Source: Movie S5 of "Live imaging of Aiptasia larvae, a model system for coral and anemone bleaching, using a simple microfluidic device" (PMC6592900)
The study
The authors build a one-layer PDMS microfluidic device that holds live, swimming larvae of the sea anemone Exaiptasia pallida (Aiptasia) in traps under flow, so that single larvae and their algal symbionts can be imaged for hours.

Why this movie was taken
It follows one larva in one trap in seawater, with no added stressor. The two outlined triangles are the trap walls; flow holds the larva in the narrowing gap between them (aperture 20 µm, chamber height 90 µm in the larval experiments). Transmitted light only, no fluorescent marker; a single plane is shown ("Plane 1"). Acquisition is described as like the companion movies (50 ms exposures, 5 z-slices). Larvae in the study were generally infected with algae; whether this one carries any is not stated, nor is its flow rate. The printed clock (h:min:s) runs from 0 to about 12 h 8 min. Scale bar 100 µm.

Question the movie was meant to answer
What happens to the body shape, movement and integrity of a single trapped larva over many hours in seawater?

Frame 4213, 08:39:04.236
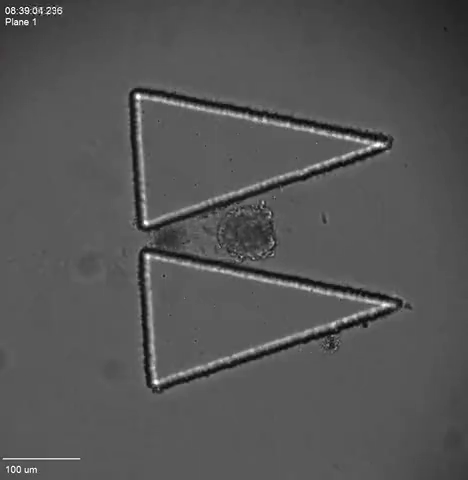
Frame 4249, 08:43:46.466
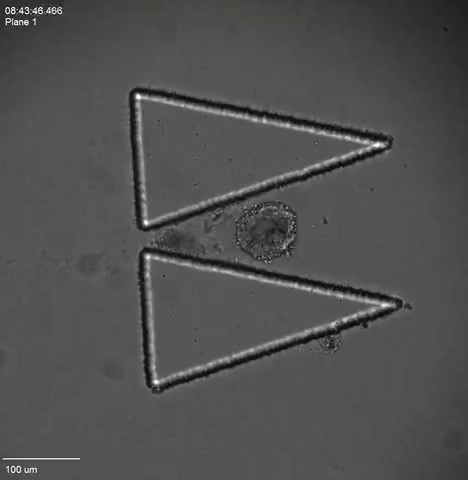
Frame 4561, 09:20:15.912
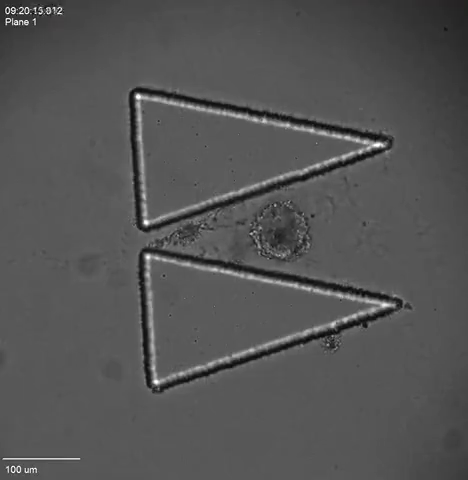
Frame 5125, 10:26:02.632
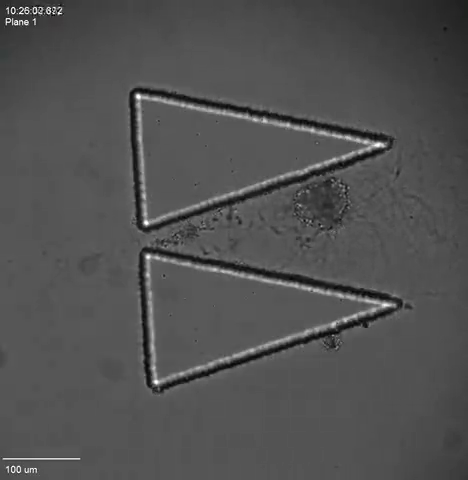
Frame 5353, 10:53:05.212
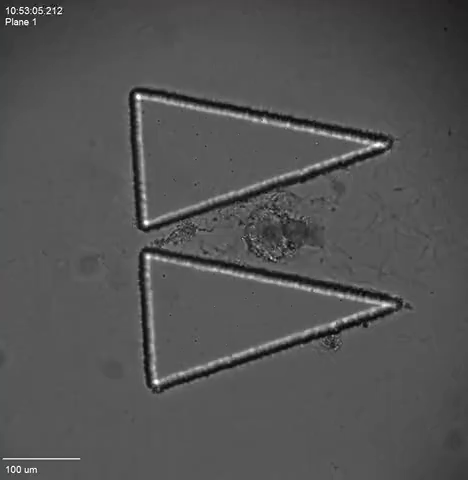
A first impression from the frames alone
A growing web of fine threads and short curved rods of unknown identity surrounds the failing larva. Seen: after release the clear water gains fine threads and short dark rods that spread well away from the body toward the trap mouth, remain there for hours, and join fine spikes on the tissue. Inference: they may be discharged nematocyst capsules and threads released as stinging cells fail, mucus strands, shed ciliated fragments, or microbes growing on the remains. Mass discharge would be a notable feature of death; microbes would be a possible contributor to it.

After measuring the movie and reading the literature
Moving threads and rods surround a dying larva
In one trapped sea-anemone larva that lost its mouth and fell apart, thin threads and short rods of unproven identity built up around the body over about 70 minutes and kept rearranging rather than forming a fixed web.

What the threads are cannot be tested here: there is no stain and no imaging faster than 70 s. What follows concerns one larva in one movie.

The larva is held for about eight and a half hours, then breaks: a dark plug stays in the throat and the rounded body moves back into the trap. The paper calls this de-mouthing and cites this movie for it. The question is what fills the water afterwards.

Something real does. Short dark rods sit in the gap between plug and body at frames 4151-4161, and the open side beside the body changes at about the same time, so a start at the wound is not proved. Over about 70 minutes line-like objects in the open trap rise from about 5 to 27 per 10^4 px2, then hold near 30; before the break they number 0.6-2.3. Control areas in the same frames stay flat. Some strands, however, hang downstream of the throat hours earlier. None of four other movies repeats the cloud, but none shows a disintegrating larva.

The cloud lasts for hours without being a fixed web. Wall debris keeps its pattern between acquisitions; the threads largely do not. Part does stay: 6 of 15 frame pairs match best within 2 px. Residual flow, cilia, body movement or swimming could each explain the change.

Lengths are 10-34 µm, with widths at the resolution limit. That suits nematocysts: Nematostella capsules are 12 to 30 µm long, and Aiptasia larvae have mature nematocytes. It does not suit single bacteria or the plump ciliates of Fig. S8B. Closeness to the body favours shed larval material, at about 50% (inference). Thread-like microbes stand at about 33%: early counts roughly double every 12 minutes before levelling off, and in Fig. S8C a few similar rods are present before obvious breakdown. No capsule firing is seen, and the slow rise argues against a single mass discharge. My linear-against-exponential fit decides nothing, because its window includes the plateau.

Of three dying larvae shown in the paper, only this one has a dense thread cloud; S8C has a few rods and S8B has ciliates. So this is not shown to be a general feature of larval death. The source reports the death and de-mouthing but, in the passages read, not the threads. The nearest outside work describes bacteria-laden mucus around failing coral. What remains new is modest: a count and time course of unidentified debris around one larva. Faster, sharper imaging with minicollagen, mucus and DNA stains would settle it.

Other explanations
1. Microbes growing on or drawn to the remains (about 33%). For: rearrangement within 70 s; early counts 2.6, 4.8, 10.9 at 4101, 4201, 4301 roughly double per 12 min before slowing to a plateau, compatible with recruitment or growth plus crowding; closeness to leaking tissue; rods near the S8C larva before breakdown; infestations frequent in these cultures. Against: single bacteria would be about 1-2 px while these are 10-34 µm, so filaments, chains or aggregates are needed; a 12 min doubling would be fast for growth alone; swimming cannot be tested.
2. The ciliates of Fig. S8B as the main population (about 4%). They are plump bright ovals along the walls, unlike thin dark curved lines. A few compact dark particles in S5 are unidentified.
3. Mucus only (about 8%). Fits branching filaments at 5281, not the separate stubby rods at 4151-4161.
4. Artefact of compression or focus (under 2%). Same-frame controls stay flat. Compression still blurs shapes and holds old texture (pre-release empty mouth correlates 0.62 at 70 s).
5. Debris from upstream (about 3%). The gradient and the empty upstream water before the break argue against it.

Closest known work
Nearest: PMC6592900 (opened; source). Same larva and de-mouthing, ciliate death in S8B, unlabelled rods in S8C. Left as new: description, count and time course of the threads and rods in this one larva.
PMC3145756 (opened in passages): Nematostella nematocyst sizes, planula set 91% basitrichs; matches the length range, but another species and capsules isolated chemically.
PMC4726165 (opened in passages): Aiptasia larvae have mature nematocytes; nothing found on release at death.
PMC9723675 (opened in passages): coral in a flow chamber challenged with Vibrio coralliilyticus; bacteria gather at pharynx and lesions, bacteria-laden mucus is released and tissue dies. Similar in having mucus and microbes around failing tissue; differs in being inoculated, labelled and in coral polyps.
PMC4964940 and PMC6462045 (not opened, abstract openings only): bacteria and ciliates, or Vibrio, in coral tissue loss; adult coral.
Searches for cnidarian larvae shedding rods or threads at death gave no direct match.

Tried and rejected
First trap mask misplaced by a frame-label offset; redone in a check, a check numbers discarded. Linear against exponential fit: uninformative because the window includes the plateau and the detector may saturate; no growth rate claimed. Cross-correlation for drift: no common direction, but 6 of 15 pairs match within 2 px. Compact dark particle as flow tracer: stays within a few px at 4691-4741, possibly stuck, so still water is not shown. Throat side could not be timed separately. Far-zone persistence in a check is contaminated by static edges and not used. Texture outside the trap mouth correlates equally before and after (0.39 against 0.30-0.41), dominated by compression, so it says nothing on motion there.

